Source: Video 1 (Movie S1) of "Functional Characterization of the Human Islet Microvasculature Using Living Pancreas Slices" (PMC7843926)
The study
The authors keep slices of pancreas from non-diabetic human organ donors alive, perfuse them under a confocal microscope, and test how islet blood vessels and the mural cells around them respond to vasoactive substances.

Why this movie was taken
It records one human islet while endothelin-1 (10 nM, applied for 5 min in the experiments), a peptide made by endothelial cells, is added to the 3 mM glucose solution. Each frame is a maximal projection of a confocal stack, one every 5 s. Fluorescent tomato lectin (red) labels blood vessels: capillaries among the endocrine cells, an arteriole at the islet border (marked * in the movie), and capillaries in the surrounding acinar tissue, which were not analysed. Grey is backscattered light, which shows the endocrine cells. The last frame is greyscale and appears to show the vessel signal alone; it carries a second * inside the islet, whose meaning is not certain. No clock or scale bar is seen in the frames supplied.

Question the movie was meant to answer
Does the diameter of islet vessels change when endothelin-1 is applied, and if so, in which vessels and when?

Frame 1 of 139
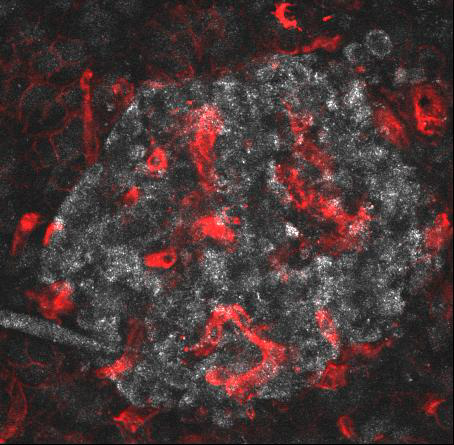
This is a living human islet, a cluster of hormone-secreting endocrine cells threaded by capillaries that bring in glucose and carry insulin and glucagon away. The endocrine cells scatter light strongly, probably because they are packed with secretory granules, so the islet stands out from the darker acinar tissue. Lectin binds sugars on the vessel lining and shows capillaries looping and branching between endocrine cells. Some, cut across, appear as rings around a dark lumen. A thicker-walled profile with an open lumen lies just outside the islet border; it could be a feeding arteriole, though no asterisk identifies it here.

Smooth muscle on arterioles and pericytes on capillaries normally set vessel calibre and so islet blood supply. Both are unlabelled, so their activity must be inferred from lumen width. Endothelin-1 from endothelial cells typically acts on ETA receptors on mural cells, raising calcium and driving actomyosin contraction; endothelial ETB receptors can oppose this through nitric oxide. The experiment asks which vessels respond. Because a slice has no normal blood flow or pressure, a local change would point to mural cells acting directly.

The system is presumably at rest in 3 mM glucose: several lumens are open, but one frame cannot reveal their existing tone.

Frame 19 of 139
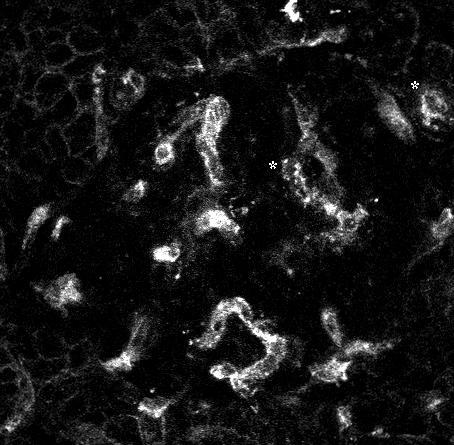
The islet vessels show no constriction that can be credited to endothelin-1 yet. Almost no live time has passed: the opening view is one still held until the lectin recording starts here. The capillary loop near the islet's edge keeps its course and branching, and the small opening in one limb is still there, so nothing suggests that pericytes have pinched it shut. The arteriole looks different from the still, but the two views appear to take in different depths: a capillary branch now joins the ring-like profile to its long neighbour. A change between them says nothing about smooth muscle.

The asterisk beside the thick-walled vessel supports the earlier guess that it is the border arteriole. The second points to a stretch of islet capillary, for a reason not yet shown. Arterioles have continuous smooth muscle, whereas capillaries have only scattered pericytes, so the two could respond differently. Endothelin-1 is not yet labelled as present, so the lectin view starting here is the better baseline for later calibre.

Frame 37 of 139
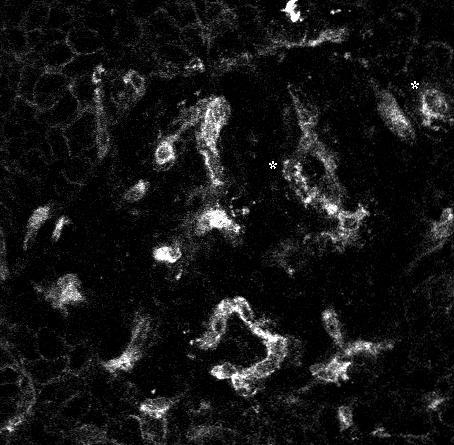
The islet's vessels hold a steady calibre through this interval, about 90 s at 5 s per scan. Beside the second asterisk, the near limb of the islet capillary shows two rows of lectin-bright spots, which are probably its opposite walls. They stay the same distance apart to within about 1%. The rounded dark gap on the limb's other side is not lumen: it lacks lectin and scatters light like the endocrine tissue, so it is probably islet cells between two branches. The border arteriole keeps its outline and a lumen darker than its wall, and the loop near the islet's edge keeps the opening in one limb.

Mural cells are therefore at a stable resting tone. No vessel shows rhythmic vasomotion that could be mistaken for a drug response. Endothelin-1 is not yet labelled as present, so this is baseline. Lectin signal fades slightly everywhere while the walls stay in place, which fits bleaching.

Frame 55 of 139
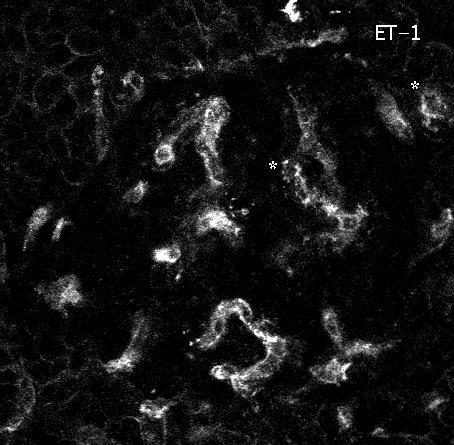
The islet has now been exposed to endothelin-1 for about 65 s, going by the ET-1 label that comes on at frame 42, but its vessels have not narrowed. The border arteriole keeps its outline and its darker lumen. The two walls of the asterisked capillary limb stay as far apart as before the drug, and the capillary loop still holds the small opening in one limb, so no pericyte has visibly pinched either capillary.

The lectin signal keeps dimming in both islet and acinar vessels, at the pace already seen before the label, which fits bleaching better than contraction. The slice has also begun to slide very slowly, most in the acinar tissue.

The label settles the earlier uncertainty: everything before it was resting tone. The quiet first minute probably reflects lag, as the peptide must wash into the chamber, diffuse into the slice and raise mural-cell calcium before actomyosin shortens. Insensitive mural cells, or opposing endothelial ETB signalling, remain possible.

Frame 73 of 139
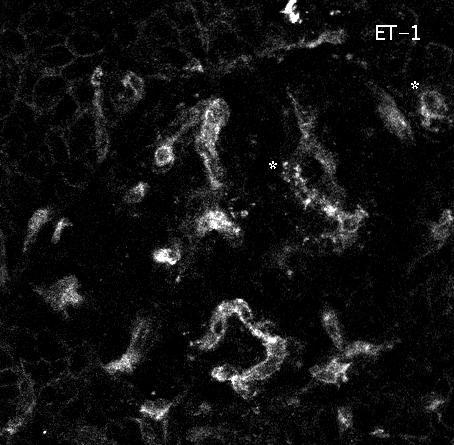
The islet vessels still hold their calibre about 2.5 min into endothelin-1. The two walls of the asterisked capillary limb keep their baseline spacing up to the last scans of the interval. Their bright spots flicker between scans without lasting change. The border arteriole's lumen stays as open as before the drug, and the loop near the islet's edge keeps its width and the opening in its limb.

The whole slice is sliding slowly, and the acinar tissue outside the islet moves furthest. Islet capillaries and the loop travel the same way by smaller amounts. Vessels contracting inside the islet would be expected to draw tissue toward themselves rather than carry the acinar tissue furthest, so settling or swelling of the slice is the likelier cause.

So long a silence is hard to explain by calcium signalling alone, which normally rises within seconds of receptor binding. Slow penetration of a peptide into a thick slice could account for it, as could mural cells here that respond weakly or not at all. Narrowing that begins now in one vessel only would favour a true local response.

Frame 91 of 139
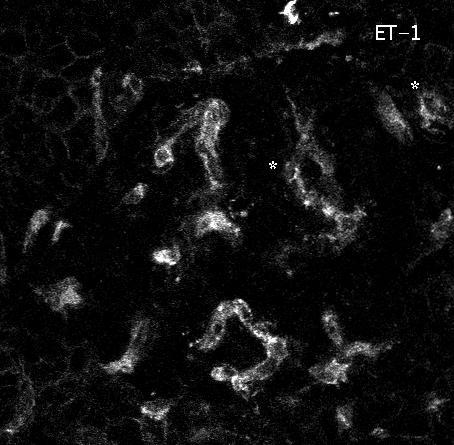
The asterisked islet capillary constricts in this interval, starting a little over 2.5 min after the ET-1 label came on. The two walls of its near limb, steady until now, move together and lose about a quarter of their spacing by 4 min. The two rows of lectin-bright spots begin to merge, and the outer wall comes inward against the slide of the tissue beside it. Pericytes on this stretch are the probable source: endothelin-1 would raise their calcium and shorten actomyosin around the tube. Cultured human brain pericytes also contract to endothelin-1, through ETA receptors [PMC8417582].

The response is local. The loop near the islet's edge keeps its width and the opening in one limb, other islet capillaries keep theirs, and the rounded gap of tissue beside the limb stays open. Slice drift or bleaching should not pick out one limb in this way, although a local tilt of that vessel is not excluded.

The border arteriole has not clearly narrowed. Its far wall is fainter, but its lumen remains about as dark against its wall as before the drug.

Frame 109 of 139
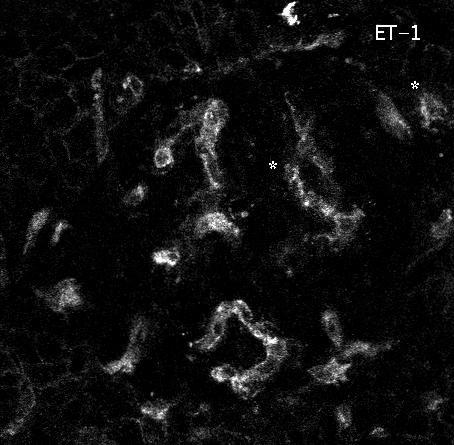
The asterisked capillary limb keeps constricting, more slowly, and the border arteriole now begins to lose its lumen, about 5.5 min after the ET-1 label appeared. The limb's walls are now roughly 40% closer than at baseline, so its two rows of lectin-bright spots read almost as one line. A continuing, decelerating squeeze suits actomyosin contraction in mural cells settling toward a new tone.

In the arteriole, the dark interior fills with wall signal step by step from about 4 min onward. Contracting smooth muscle could do this by folding the wall inward. Its outer width hardly changes, however, and only one side moves in, about as far as nearby tissue slides, so a tilt that brings wall into view over the lumen remains possible.

The loop near the islet's edge still keeps its course, width and opening. Delivery lag is a poor explanation for its silence after this long. Its pericytes are more likely sparse, less sensitive to endothelin-1, or opposed by endothelial ETB signalling. The label remains on past the nominal 5 min, so no washout is shown yet.

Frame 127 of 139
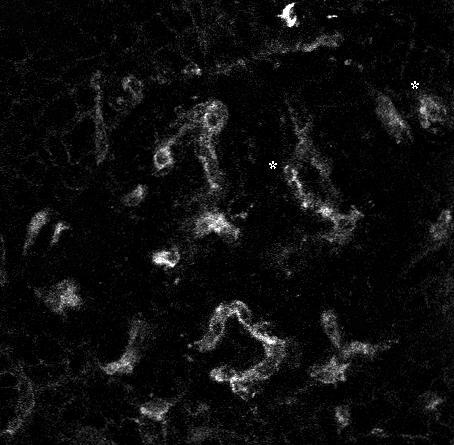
Endothelin-1 delivery ends in this interval, as the ET-1 label goes off at frame 123, with two vessels already closed down. The asterisked capillary limb stops narrowing at about 56% of its baseline wall spacing, and the border arteriole's lumen finishes filling before the label disappears. The label lasted nearly 7 min at 5 s per scan, against a nominal 5 min.

Both changes level off rather than running on with the slice's steady slide, which favours mural cells reaching a new tone over drift. The loop near the islet's edge keeps its width and opening.

Across the islet from the loop, a capillary bend that looked filled opens into a ring around a dark lumen. Pericyte relaxation could do this, but it starts while the drug is on, and the limb just below fades on one side while a stretch further along keeps its width. A shift in depth or tilt is likelier.

Reopening is not expected yet: in rat mesenteric arteries endothelin-1 contractions outlast washout, with a half-time above 20 min [PMC2879375].

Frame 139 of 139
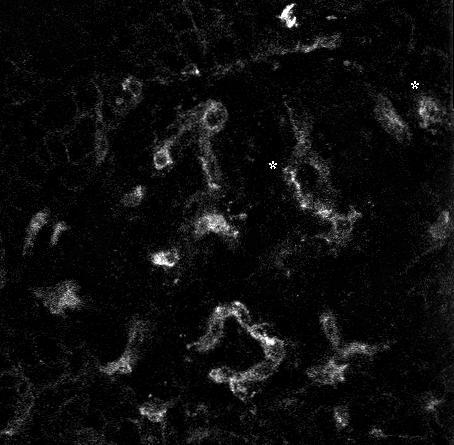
The constricted vessels do not reopen in the first 85 s after the ET-1 label goes off. The walls of the asterisked capillary limb stay at their new spacing, about 44% closer than before the drug, and the border arteriole's lumen stays filled. Holding tone after washout is what endothelin-1 typically produces, because it stays bound to its receptors. So short a recovery period cannot show whether either change is reversible.

The slice goes on sliding while the limb's spacing stays flat, so its narrowing does not simply follow that motion. The arteriole is less certain, since tilt could also hide its lumen.

The loop's limb keeps its opening, and its width differs from baseline by only a few per cent. The capillary bend across from it shows a crisper ring with the same outer width, while the limb just below fades further and lectin signal in nearby acinar tissue keeps falling. Changing depth and bleaching explain these better than pericytes relaxing.

Overall, endothelin-1 is followed by a strong, sustained constriction of one capillary segment, probable closure of the arteriole's lumen, and no clear response in most islet capillaries.

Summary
Endocrine cells in the islet depend on capillaries supplied by arterioles, and mural cells set the calibre of both. Endothelin-1 normally raises mural-cell calcium and so shortens actomyosin. The opening view is one held still; the live lectin series runs from frame 19, about 10 min at 5 s per scan. For about 2 min in 3 mM glucose the vessels showed steady calibre and no vasomotion. The ET-1 label then stayed on from frame 42 to 122, nearly 7 min, against a nominal 5. For the first 2.5 min of exposure nothing narrowed. The near limb of the asterisked islet capillary then constricted: its walls began to approach at about frames 73–76, had lost a quarter of their spacing by frame 91, and levelled off about 44% closer by frames 120–125. The border arteriole kept its lumen until about frame 90, then lost it progressively until about frame 117. Neither reopened in the 85 s after the label went off. The loop near the islet's edge and the other islet capillaries that could be compared kept their width to within a few per cent. Lectin signal faded by bleaching and the whole slice slid slowly, but neither explains narrowing confined to one limb.

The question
Yes, in a few vessels. One islet capillary segment constricts strongly, starting a little over 2.5 min after the label comes on, reaching half of its change after roughly another 75 s, and then holding. Its wall spacing was flat to about 1% before and during early exposure. It was flat again after the label went off although the slice still moved, so this is the firmest response. The arteriole's lumen closes later, from about 4 min, but its outer width hardly changes, so constriction is probable and tilt is not excluded. Most islet capillaries, including the loop, do not respond measurably. One slice without a vehicle run cannot prove that endothelin-1 was the cause, and the short recovery does not test reversibility.

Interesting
Capillary segments within one islet differ in sensitivity: one limb loses almost half its width while its neighbours do not change. If it were a perfused cylinder, its resistance would rise about tenfold, enough to divert blood to other endocrine cells. Pericyte coverage, pericyte type or ETA/ETB balance could differ. Confidence is high for the difference, low for its cause. Stain pericytes and receptors in the same slice afterwards, and repeat with vehicle and with an ETA blocker.

The capillary limb begins to constrict about 1.5 min before the arteriole's lumen starts to close. Local pericytes may therefore act on their own rather than follow the feeding vessel, or the peptide may simply reach the two at different times. Confidence is moderate for the order, low for the reason. Image mural-cell calcium in both vessels with a fluorescent tracer added to the drug to time its arrival.

A capillary bend across the islet opens into a ring around a dark lumen from about frame 115, while the limb just below fades. Tissue beyond the constricting limb also moves increasingly toward it after about frame 76, on top of a slide that is largest in acinar tissue. Contracting vessels might pull on nearby tissue and tilt neighbours, although uneven slice drift is an alternative. Confidence is low. Map displacement in the full stacks, using backscatter as a reference, with and without endothelin-1.

